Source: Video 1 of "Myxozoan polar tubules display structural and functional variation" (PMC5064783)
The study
Myxozoans are microscopic parasites related to jellyfish. Their spores carry polar capsules, stinging organelles that each hold a tightly coiled, inverted tubule which is ejected by turning inside out. The authors compare the structure and firing of these tubules in the myxospores of three Myxobolus species.

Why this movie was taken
It is a wide-field view of many Myxobolus klamathellus myxospores, isolated from a cyst in a blue chub, dried and then rehydrated. The capsules were labelled beforehand with toluidine blue, which stains their anionic poly-γ-glutamate content, so the dye serves as a marker of capsule content. Discharge was induced with 0.1 M NaOH. It is a single-panel colour light microscopy view; a red circle marks a capsule that is about to discharge. The paper's colour clips were recorded at about 12 frames per second on average; no clock is printed, and the playback speed of this file is not stated. Scale bar 14 µm.

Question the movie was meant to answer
When capsules are triggered, how do the tubule and the labelled capsule content behave over time, and where does the dye go?

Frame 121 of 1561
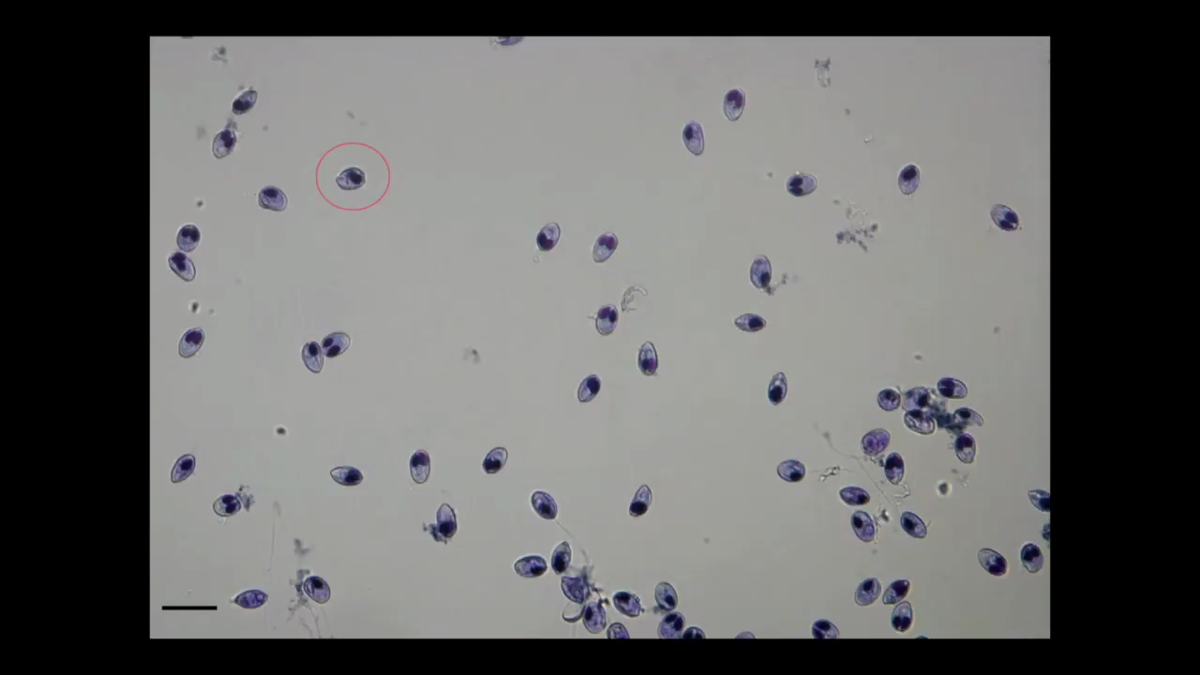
These are myxospores, the hard-shelled stage that in other myxozoans is typically eaten by an annelid worm. Each *Myxobolus* spore encloses two polar capsules at its anterior end and an infective sporoplasm behind them. A capsule holds a coiled, inverted tubule in a matrix of poly-γ-glutamate. In related cnidarian stinging capsules, this polyanion and its counterions draw in water and build the pressure that turns the tubule inside out; in an infection, the myxozoan tubule is thought to anchor the spore to the host gut. Here NaOH replaces the natural trigger, and because the spores were dried and rehydrated, firing probably depends on stored capsule mechanics rather than living signalling. Toluidine blue will show whether the polyanion stays in the capsule, enters the tubule or escapes.

Most capsules are still loaded: dense dye fills one end of the spore, as two lobes where both capsules lie side by side and as a single mass where they overlap, while the sporoplasm end is paler. The circled spore also retains its dark content, with no tubule visible. A few long, fine threads lie among the clustered spores, one near a spore lacking the dense capsule masses, so some capsules have probably already fired. One frame cannot show when.

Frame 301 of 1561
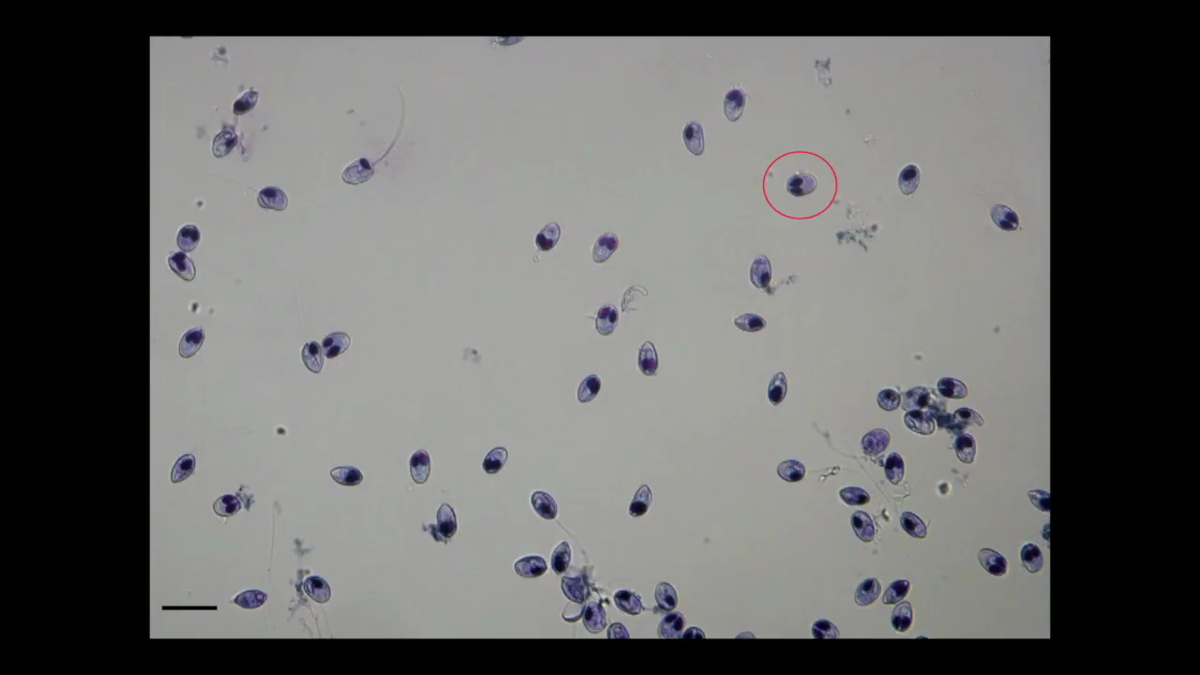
One capsule of the first circled spore has fired, turning its tubule out and driving polyanion into it. Within 3 frames the spore goes from loaded to carrying a thick tubule more than three scale bars long, with no dye cloud and no turn of the body. Roughly 6-9 frames later, dye bursts out near the base and part-way along the shaft, the near shaft straightens, and the spore swings onto its side. The swing therefore goes with pressure loss and a tightening tubule rather than with the thrust of eversion. A dark mass remains at the apex, probably the second capsule still loaded, so the two can fire independently.

Over the next 30 frames the tubule thinned and its visible length fell to roughly half, leaving a smooth curve. Loss of both length and width suggests an elastic wall recoiling as pressure and content were lost, although part of the tubule could have left focus. The dye cloud beside the base then faded, consistent with diffusion.

An unmarked spore in the nearby pair also released dye, slightly later, despite sharing the same bath; thresholds or NaOH access probably vary. The newly circled spore remains loaded.

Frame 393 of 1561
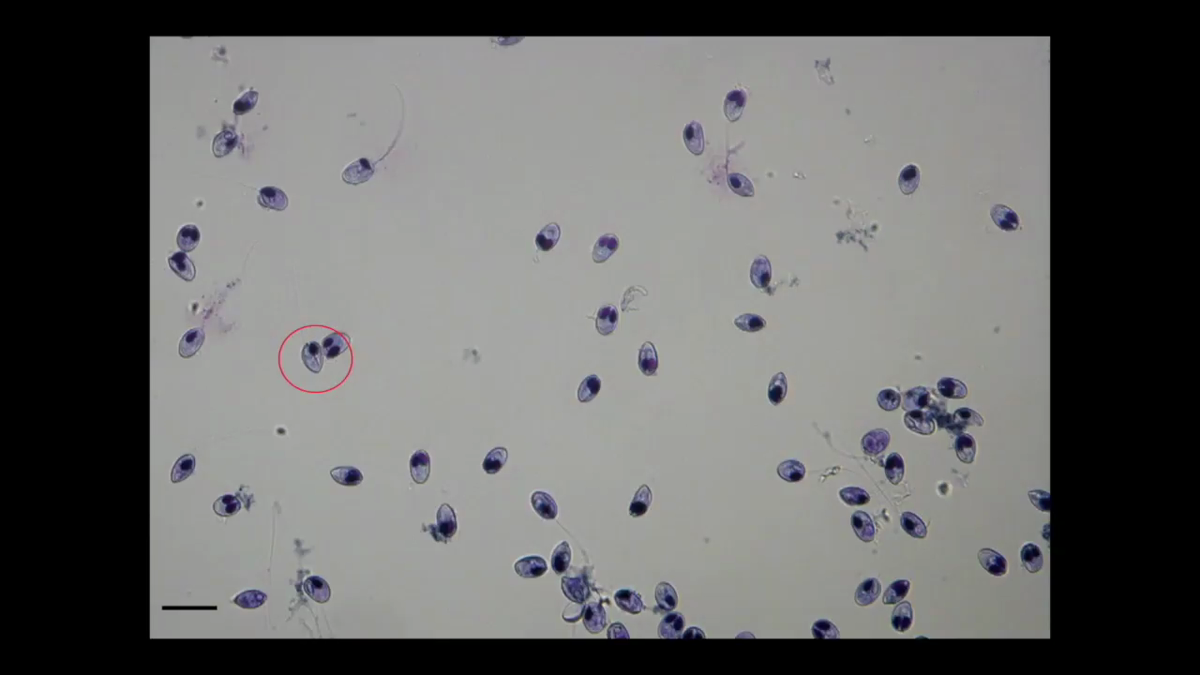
The circled spore fires and its tubule then truly contracts. A short stub projects from the apex for about 10 frames. Then, within 3 frames, a tubule about four and a half scale bars (64 µm) long loops past one neighbour and ends beside another. Dye beads appear along the near shaft about 9 frames later while the tubule is still fully extended. Next the tubule shortens, dye surrounds it, and one dark mass remains, probably the unfired capsule. So elongation precedes the dye escape, which starts along the near shaft, and pressure loss probably lets a stretched elastic wall recoil.

The spore stayed put during extension, then slid about 16 µm toward its tubule in two quick steps and rolled. The far loop held its place during the first step, so the distal tubule had probably stuck near the second neighbour and pulled the spore in; a close-up of this event from the same study marks an anchorage point there. This shows real shortening, not just loss of focus.

A second, unmarked spore near the left edge repeats the sequence: a tubule grows past half length and then, 3 frames later, to about five scale bars, before shortening with a spreading dye cloud. The newly circled pair still holds dense capsule content.

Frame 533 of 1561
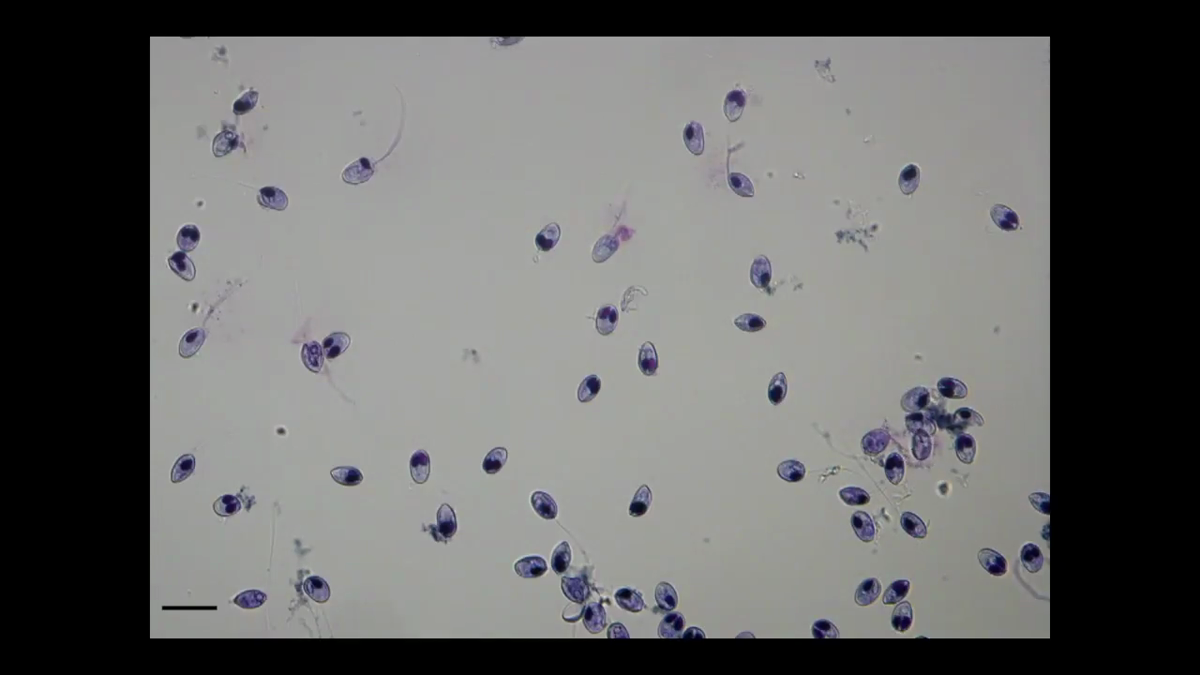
Several more capsules fire, close together after a quiet stretch, although all share one bath, so each probably reaches its own threshold. The circled spore keeps its load for about 70 frames, then shows a short tubule and, a few frames later, a nearly straight one about three scale bars long. It emerges from the end away from the dark capsule mass, and loops appear inside the shell, so it probably everted partly within or beneath the spore. It stays extended for about 20 frames, then shortens to about one bar while dye spreads at both ends of the spore, fitting pressure loss and elastic recoil.

A spore near the centre everts a thin tubule at least two and a half bars long and, in the same 3 frames, extrudes dense content from its apex. By about 18 frames later the tubule has shrunk to a stub, while the spore body stays pale and the mass outside lightens. Both dark lobes are gone, so both capsules discharged or were extruded, possibly one by each route.

In the right-hand cluster, a spore hops about a body length within 3 frames as dye and a short stained shaft appear against its neighbour, then swings further about 12 frames later, probably dragged by a contracting tubule. Near the lower right edge, a thick, curved tubule appears behind a spore that stays loaded; its base is unclear and may lie outside the field. Older dye clouds keep fading, consistent with diffusion.

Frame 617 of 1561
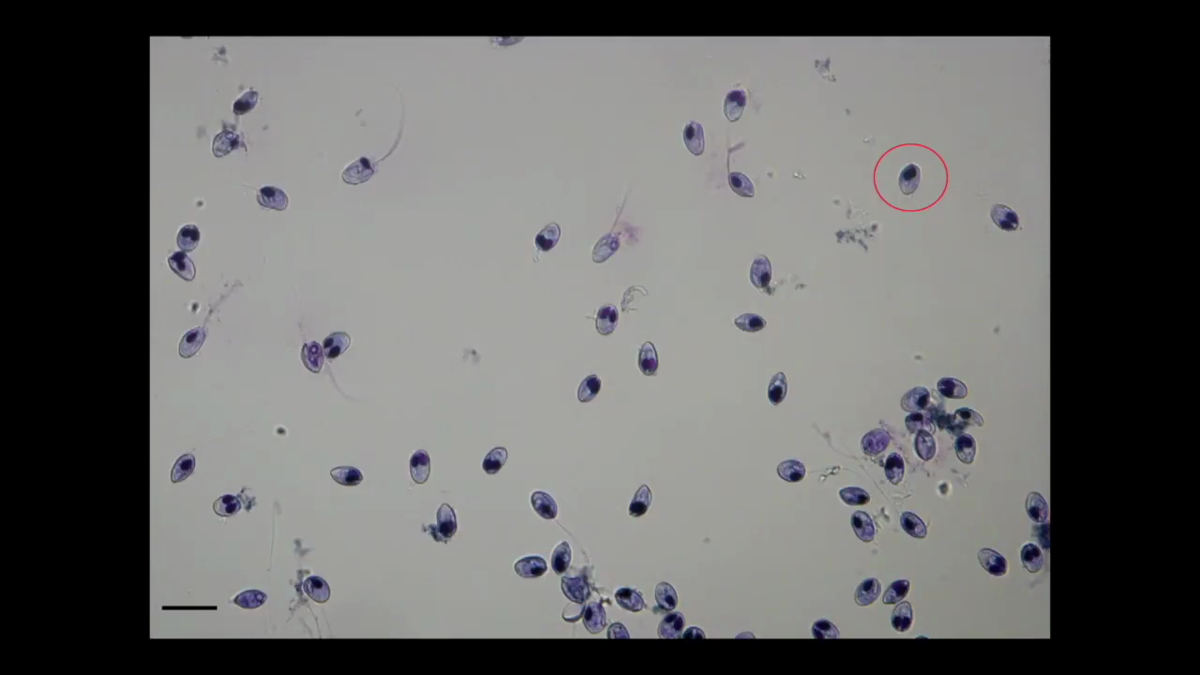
The thick tubule near the lower right edge contracts early in this interval. It thins to a smaller loop within 3 frames; over the next 3 only a faint outline remains, and the spore at the edge above it swings from nearly horizontal to upright while the dark material beside it shifts inward. The loss of length and width just before the movement fits a shortening tubule dragging whatever it has stuck to. Its base is still unclear and may lie with the edge spore or outside the field.

Elsewhere, released polyanion is dispersing. The dense mass beside the central spore thins to a faint haze, and its slender tubule stays about the same length, so once contracted, tubules seem to hold their shape while dye diffuses slowly away. The dye over the left-hand pair clears too, leaving a fine thread.

The newly circled spore remains loaded with no tubule, so its capsules have not yet reached threshold.

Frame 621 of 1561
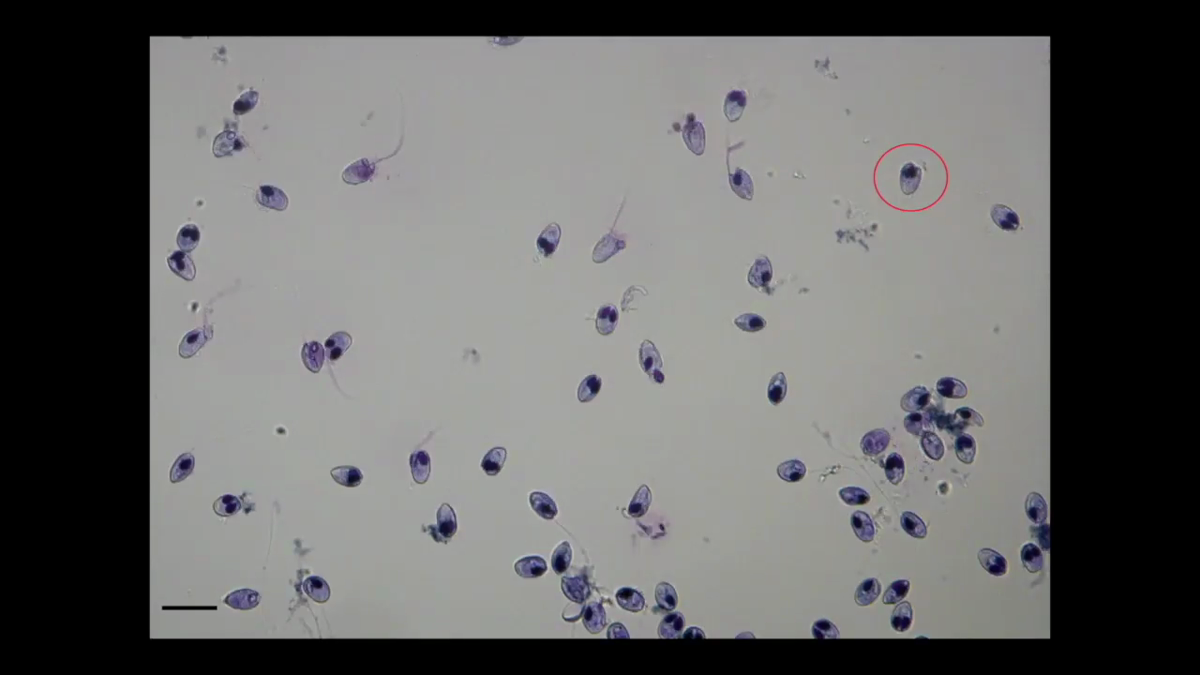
Several capsules lose their contents, but widely separated spores change within a single frame and then hold almost still for three. Fading dye clouds jump too, so this is probably a cut in the recording; it hides the order and speed of firing.

An upper-left spore that already carried a curved tubule has lost its remaining dark mass, leaving dye at its apex. This supports the view that such masses are second capsules still loaded. A spore left of centre now bears a fine tubule with faint dye.

Others fail to make a clear tubule. One near the top has paled, with two dark bodies outside its apex, and a central spore has one dense body outside and one inside. Probably whole capsules or cohesive polyanion were squeezed out without normal eversion. A lower spore sits beside dispersed dye and a dark fragment, keeping one dark mass.

The circled spore still holds dense content, with a small projection at its apex, but no long tubule.

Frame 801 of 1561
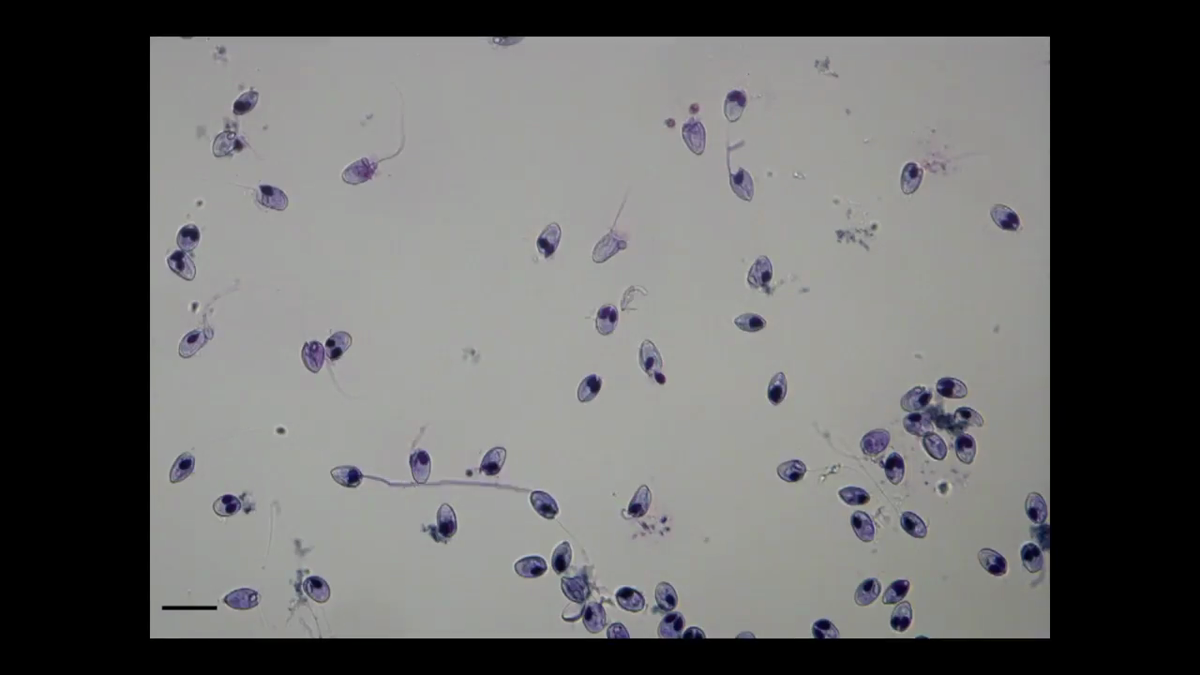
Two capsules evert long tubules and fill them before any dye cloud appears. The upper-right spore's apical projection grows slightly for a few frames, then within 3 frames a stained tubule about four scale bars (59 µm) long arches over to a neighbouring spore. It stays extended for about 12 frames, then within 3 more the long tubule is gone and a dye cloud with granules lies outside the apex. Only one dark mass remains within, so one capsule has fired. Neither spore moves, so the tip was probably not firmly stuck, and a faint thread later visible in the cloud is probably the contracted tubule.

The newly circled spore stays loaded for at least 60 frames, then everts a thick tubule caught part-way, at over one scale bar. Three frames later it is about three bars (43 µm) long and reaches a neighbouring spore. Dye fills its length with no obvious cloud, and neither spore has shifted, which supports polyanion entering the tubule before leakage and contraction.

Another spore nearby has extruded a compact dark body. Similar bodies at the top and central spores stay discrete, fitting whole capsules or cohesive gel. Beside a lower spore, haze gives way to specks, so some polyanion probably aggregates with dye rather than simply diffusing away.

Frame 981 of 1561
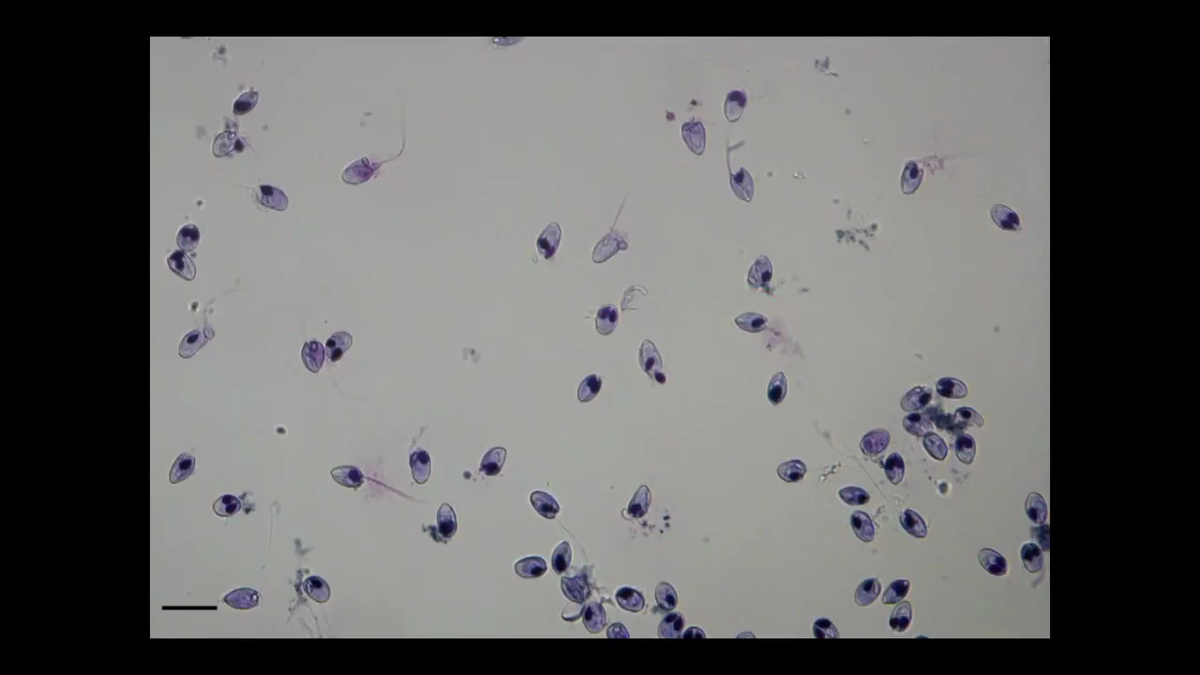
Two tubules lose their stretch as part of their polyanion escapes. The tubule already extended first straightens with its tip still beside the neighbour it reached, then, about 10 frames after full extension, dye appears around the near shaft just as the far end draws back. By 30 frames it is less than half its former three scale bars. Neither spore moves, so any hold on the neighbour was weak; firm anchorage seems necessary for dragging. Over the next 150 frames the remnant stays straight and stained while the cloud slowly softens, so contraction is fast and dispersal slow. Some labelled polyanion probably stays in or on the tubule wall.

The newly circled spore stays loaded for at least 90 frames, then within 3 frames everts a tubule over four scale bars long that runs past several spores. It stays extended for about 9 frames. Dye then appears at the near shaft, and within about 12 more the far length is lost, leaving a plume beyond the apex. The spore body barely moves, and a dark mass remains, probably the second capsule.

The bodies outside the top spore have shrunk and dulled, which favours slowly dissolving gel over intact capsules there.

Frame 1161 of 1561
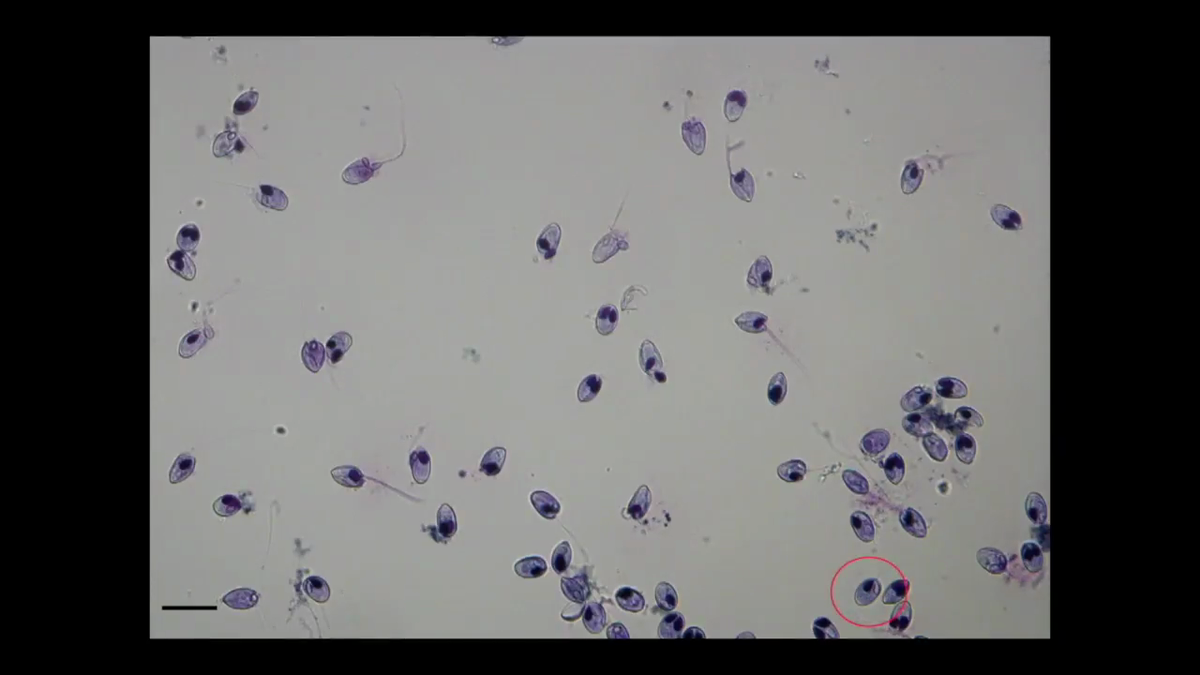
The circled spore everts a tubule, then lets it contract as polyanion escapes. It stays loaded for at least 60 frames, then within 3 frames turns as the first part of a tubule emerges. Within about 6 more frames the tubule runs past a neighbouring spore to a length of about three scale bars (44 µm). It then stays long for about 18 frames while dye builds up near its base, before the far stretch is lost and a dye cloud fills the gap between the two spores. The turn came with eversion and the spore barely moved during contraction, so here eversion thrust probably turned it. Its body is now pale with no clear dark mass, so both capsules may have emptied, although only one tubule was visible.

While that tubule is extended, a spore near the right edge loses its load within a few frames into a dense plume that then spreads, with no tubule seen, so this content probably left as cohesive gel or around the base of a hidden tubule.

As the earlier upper spore's plume clears, its contracted, stained tubule stands out. The left spore's tubule also stays stained after its cloud fades, strengthening the case for retained polyanion. The newly circled spore remains loaded.

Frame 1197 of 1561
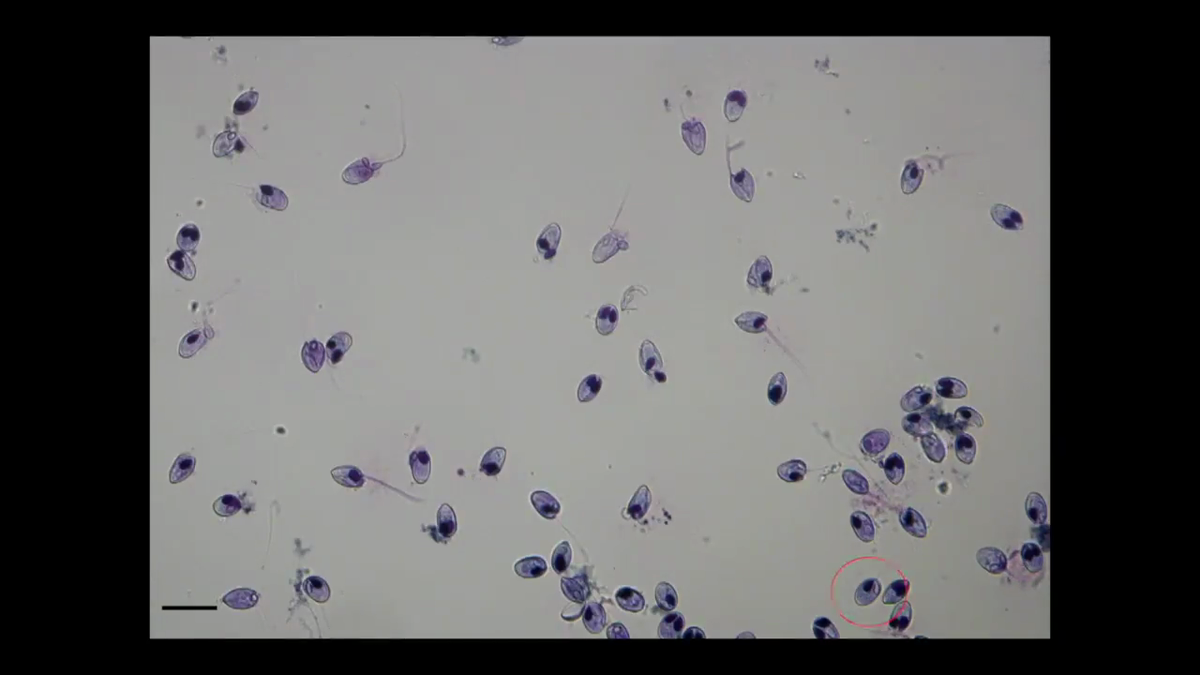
No capsule fires in these 36 frames: the circled spore and its neighbour keep their dense polyanion, with no tubule or dye outside either apex. With every spore still in NaOH, this quiet stretch fits firing that is all-or-nothing for each capsule. Any build-up toward threshold, such as weakening of the capsule's plug or swelling of its matrix, is too subtle to see here.

The spores that fired earlier have reached a slow phase. The stained material between the spores of the right-hand group and the plume at the right edge change little, and the contracted tubules keep their length and stain. That contrasts with the large losses of tubule length seen earlier within 30 frames or fewer. Very slow fading cannot be judged over so short a stretch, because video compression hides small changes in pale areas. The lingering stain is probably polyanion bound to tubule walls or held in a cohesive gel, since freely dissolved dye should spread faster.

